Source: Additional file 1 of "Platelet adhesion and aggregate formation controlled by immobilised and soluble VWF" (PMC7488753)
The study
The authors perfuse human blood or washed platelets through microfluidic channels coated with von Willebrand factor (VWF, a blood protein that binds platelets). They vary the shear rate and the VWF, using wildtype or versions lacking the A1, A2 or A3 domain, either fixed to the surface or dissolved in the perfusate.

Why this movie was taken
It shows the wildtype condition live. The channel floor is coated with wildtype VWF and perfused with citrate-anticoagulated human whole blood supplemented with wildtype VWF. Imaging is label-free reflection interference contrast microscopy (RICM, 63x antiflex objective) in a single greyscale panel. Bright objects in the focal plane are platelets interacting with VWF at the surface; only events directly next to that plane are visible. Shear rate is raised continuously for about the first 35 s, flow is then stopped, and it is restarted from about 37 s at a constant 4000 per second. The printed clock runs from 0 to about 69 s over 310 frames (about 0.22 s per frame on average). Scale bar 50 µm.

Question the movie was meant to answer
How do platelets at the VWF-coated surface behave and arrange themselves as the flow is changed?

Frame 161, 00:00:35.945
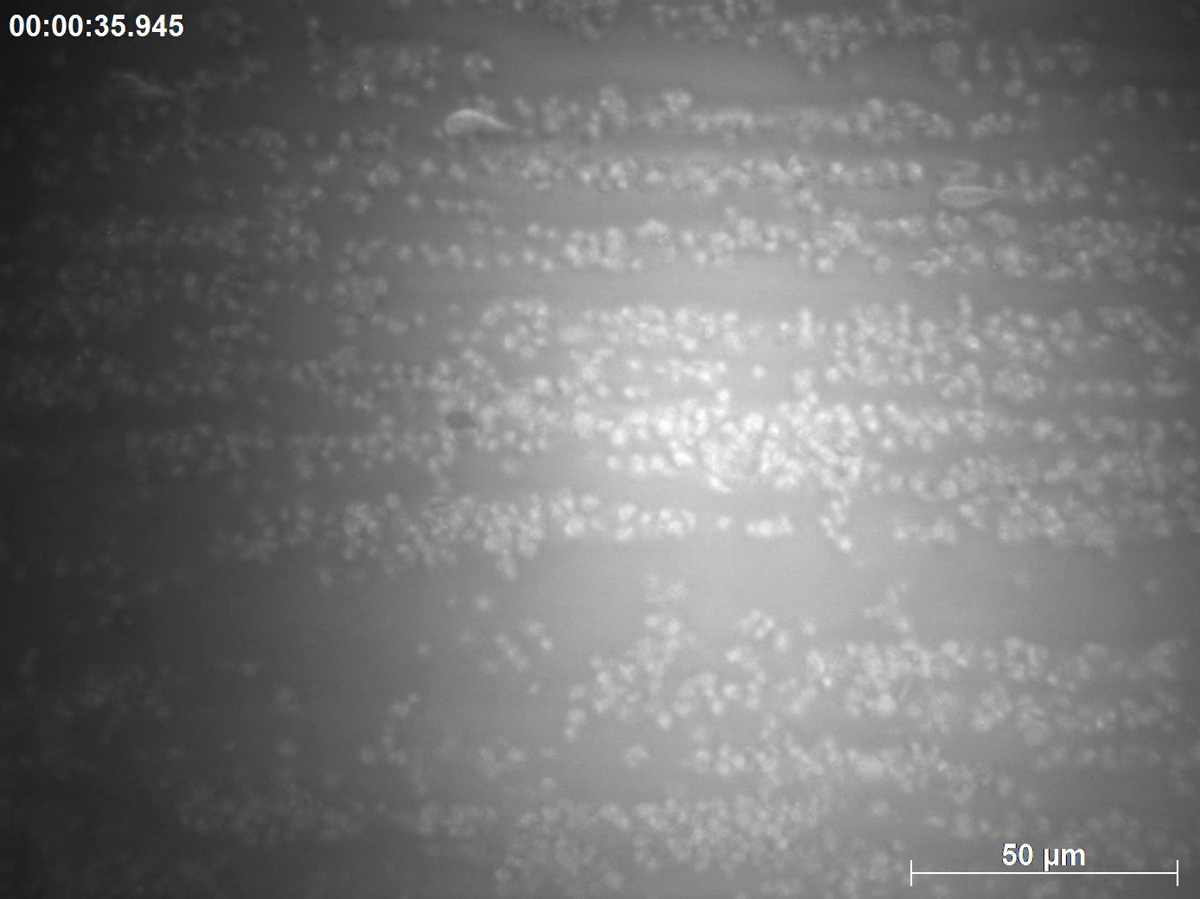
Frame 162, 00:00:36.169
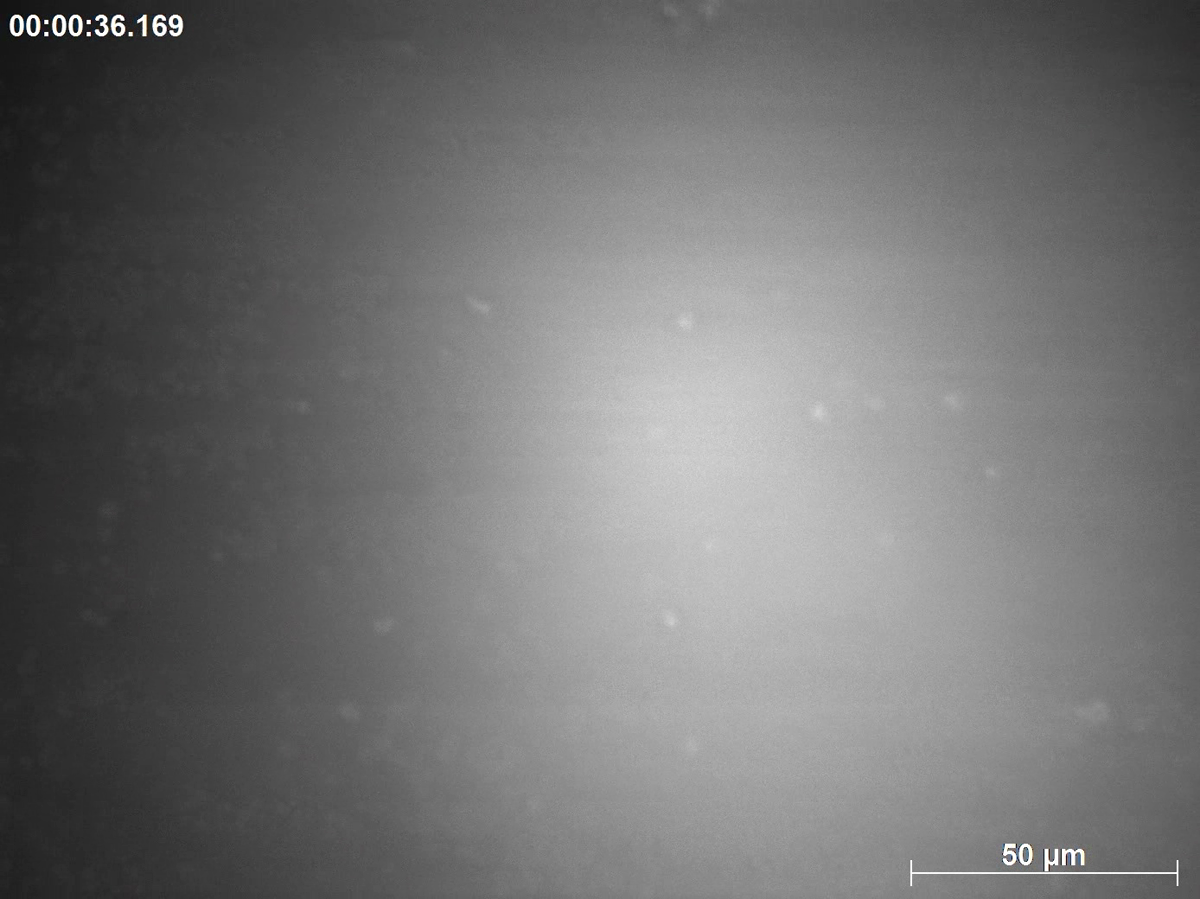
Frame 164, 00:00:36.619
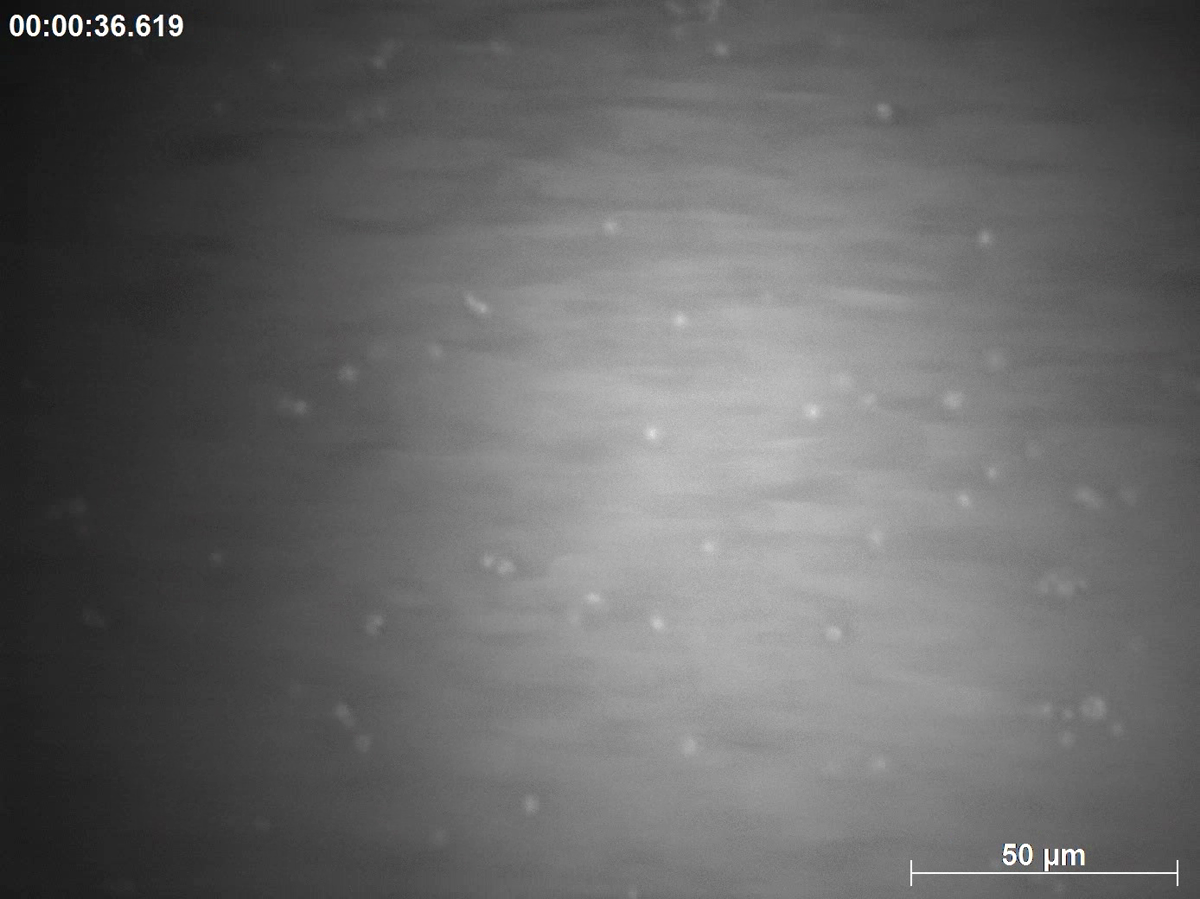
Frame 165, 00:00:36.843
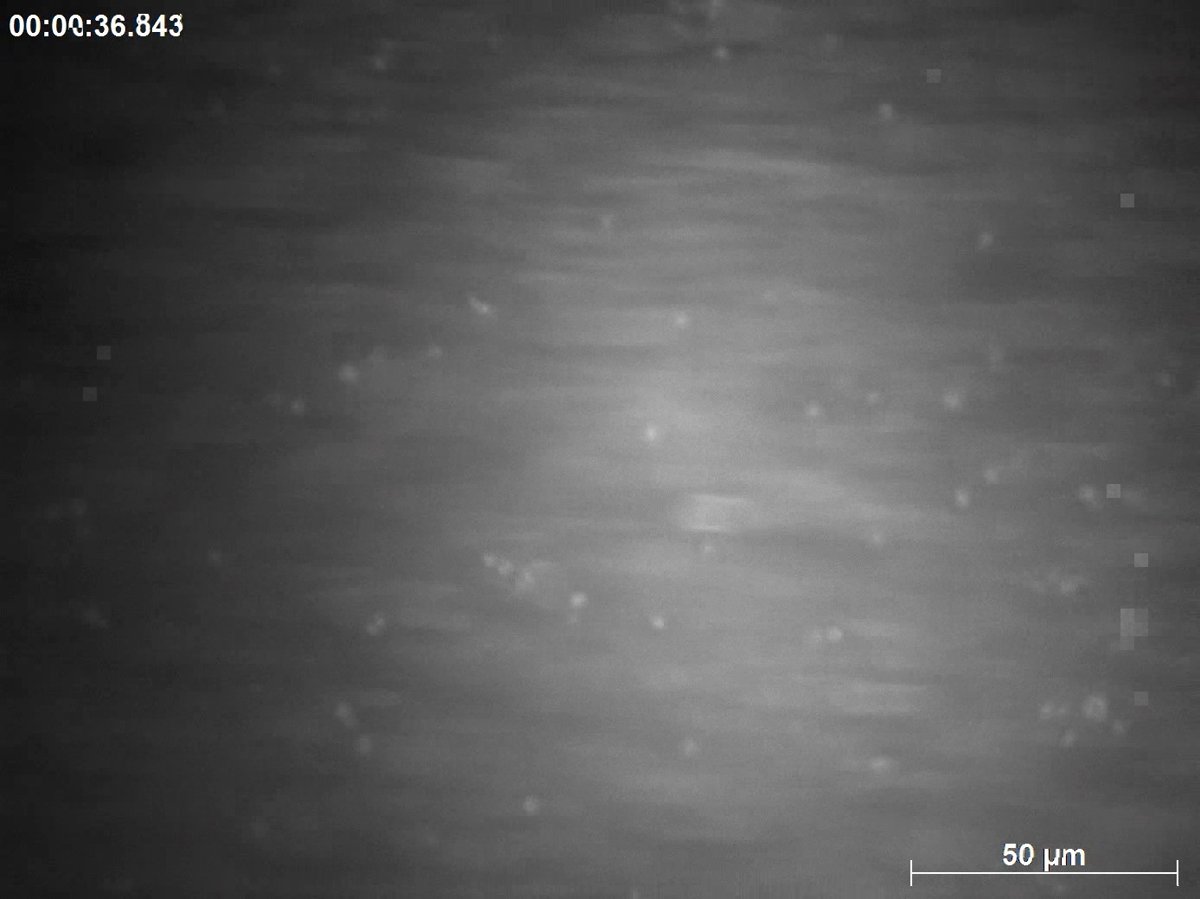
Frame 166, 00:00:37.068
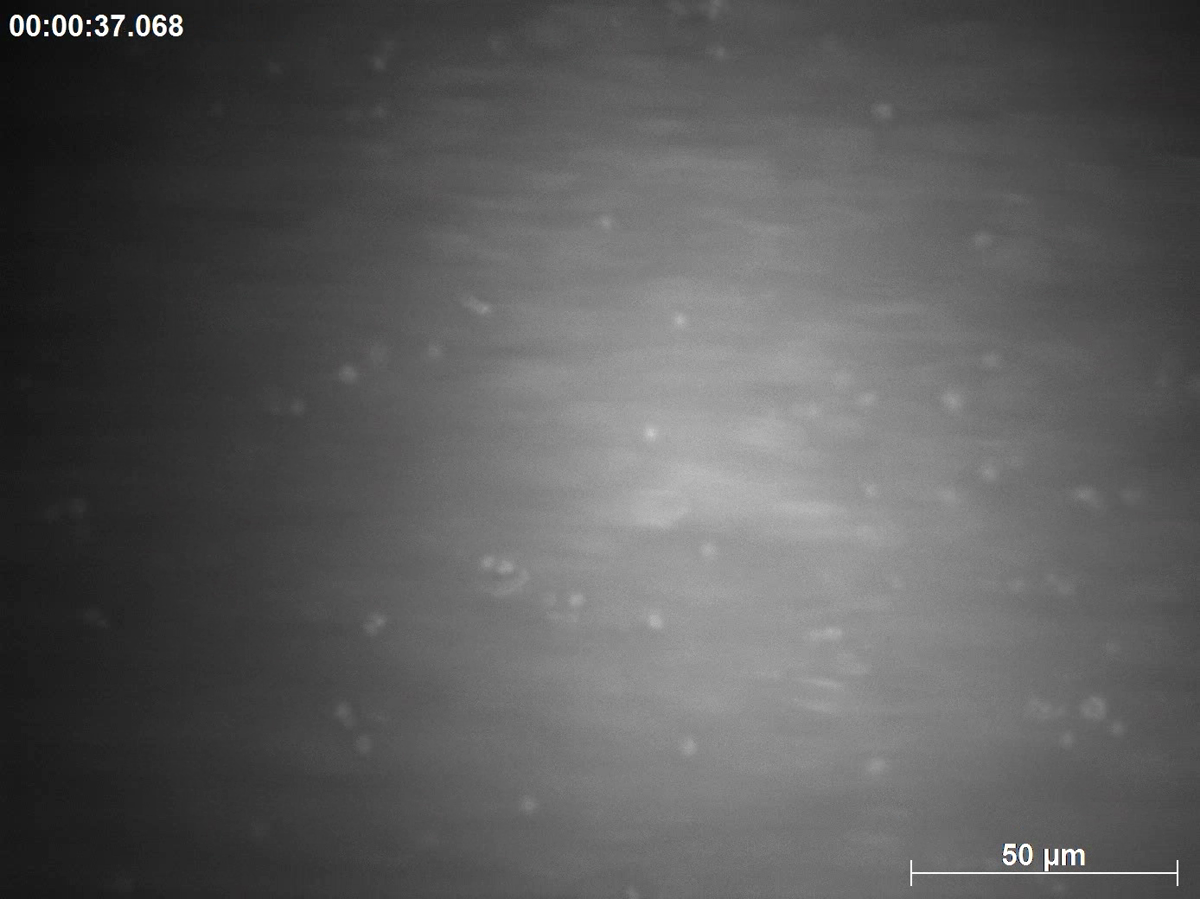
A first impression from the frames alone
Near-total platelet release precedes visible slowing of the blood. Seen: well over a thousand bound platelets, including the dense central band and the tethered teardrop cells, are gone one frame (about 0.22 s) later. The background is then still smooth, as when red cells are too fast to resolve; red-cell streaks appear only from 36.6 s. The loss therefore comes at or before the deceleration, not after the blood has stopped. Known: A1–GPIbα bonds are short-lived, and VWF is expected to compact when shear falls. Inference: VWF recoil may release the cells, but this order fits a brief surge, pressure pulse or valve-switch transient at least as well, as would an edit in the recording hidden by a regenerated clock. Patchwise losses earlier in the ramp left strong assemblies in place; this one spared almost nothing, so the trigger is probably shared across the field.

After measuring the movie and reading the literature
Platelets vanish before blood visibly slows
In one movie, at its one flow stop, nearly all platelets held on a VWF-coated floor disappear between two neighbouring frames while the blood still looks fast, but that look cannot tell whether the shear had already dropped, had briefly surged, or whether part of the recording is missing.

Said first: the tests that would settle the cause, raw timestamps, a pressure trace and a second stop, cannot be run. This is one event in one movie.

Seen. Platelets rolling on VWF build up through the ramp, then nearly all are gone in the next frame. In the well-lit area 528 cells become 8. By frame 163, 26 of 582 old positions have any signal, which is the chance level. Locally isolated cells go too: 1 of 53 has signal, against a mean of 93% in control frames. The faint copy of the old pattern at the dark left of 162 looks like video compression. The blood is smooth in 162-163, and red-cell streaks come only in 164-166. The first reader saw this correctly.

Not shown. Release before deceleration does not follow. When I smeared the streaks as if flow were five times faster, they sank to the level of 162-163. The shear may therefore have fallen a long way while the blood still looked fast, and still have carried freed cells out of view. GPIb leaves VWF at 23 per second or faster when flow stops, and the authors report immediate disassembly at this stop.

Against that reading. Platelets that landed afterwards stay through the slowest visible flow: 22 of 22 from 163 to 166, and 32 of 40 from 164 to 166, about as at full flow (37 of 48, 49 of 62). Slow flow alone does not strip single cells, although cells held at high shear may be bound differently. This favours a transient at the pump change. Fig. 5b, read by eye, shows brief intensity dips at shear-step changes in all four traces, even without the A1 domain, so program changes do disturb this set-up; the dips are partial and do not show platelet loss. Rolling did not speed up beforehand.

A recording gap also remains open. No exposure catches the loss halfway, while earlier patch losses do. The clock is perfectly even, the Methods give another frame rate, and no standstill is seen. Against a long gap, new cells rise 8, 22, 36 from an apparently empty floor.

I put a hidden shear drop at 35%, a transient at 30%, a gap at 30%. None is secure. The disassembly is the paper's own result; what is left is an order of two frames, measured with a gauge too coarse to give it meaning.

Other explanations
1. Pressure or flow transient when the pump changes program, about 30%. For: field-wide and unselective; later slow flow spares single cells; pneumatic drive; Fig. 5b, read by eye, shows a brief dip in RICM intensity at shear-step changes in all four traces, del-A1 included, so program changes disturb the image in this set-up. Against: bulk rolling drift did not rise in frames 100-160; the Fig. 5b dips are partial and recover, and do not show platelet loss; a pulse shorter than a frame is unmeasured.
2. Cut or pause between 161 and 162, about 30%. For: complete replacement of the population; no half-lost exposure, while patch losses at 128 and 154 pass through median 0.74 and 0.68 contrast; sampled clock stamps are even to 0.7 ms, so a regenerated clock would hide a gap; Methods give two frames per second and 30-s steps, not 4.45 per second and a 35-s ramp, though this movie may have used other settings; no standstill is seen despite the stated stop. Against: only 19 new peaks appear in 162, against 22-74 per step in 167-185, so the floor was emptied, or flow restarted over an empty floor, shortly before.
3. Focus or contrast loss with cells still there, under 5%: new cells are in focus and the old pattern never returns.
4. Codec error as the cause, under 1%: explains only the ghost.

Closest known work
Nearest is the source, PMC7488753 (opened): the immediate disassembly itself. What remains is only the order within about two frames and the loss of isolated cells, neither with an established cause.
PMC5567343 (Fu 2017, passages): VWF relaxation and GPIb dissociation at flow cessation; tethered VWF with soluble GPIb, not platelets in blood.
PMC12687593 (PNAS Nexus 2025, passages): simulated aggregates dissolve below critical shear, over several seconds after leaving the wall; cites Chen 2013 and Ruggeri 2006 for reversal on flow stop or reduction.
PMC4788635 (passages): platelets on A1 on polystyrene detach when shear stress is stepped down from 2 to 0.1 dyn/cm2, those on glass do not significantly; isolated A1, stepwise.
Not read: Ruggeri 2006 PMC1895550 and Schneider 2007 PMC1876544, not in the open collection; Chen 2013, not found.

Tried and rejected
Moved field: no shift restores the 161 pattern. Substrate landmarks to test a splice were too weak (correlations 0.02-0.09). A second cut or loss at 166/167 is not excluded: 22 of 22 cells from 163 fall to 19 in 167, 26 of 40 from 164 remain, and only 28 of 52 peaks in 166 have signal in 167, but streaks in 166 create false peaks and recognisable cells persist with a small downstream shift. The absence of a half-lost exposure does not prove a cut: patch losses may be slower events, and the eight or so new cells in 162 also have lower contrast than in 163, which codec lag or late landing could explain. Absolute speed from streaks is a range because exposure is unknown. The first estimate of 27 of 52 matching peaks in 162 was mainly left-side ghost. Frame 165 counts are inflated by streaks and blocks.

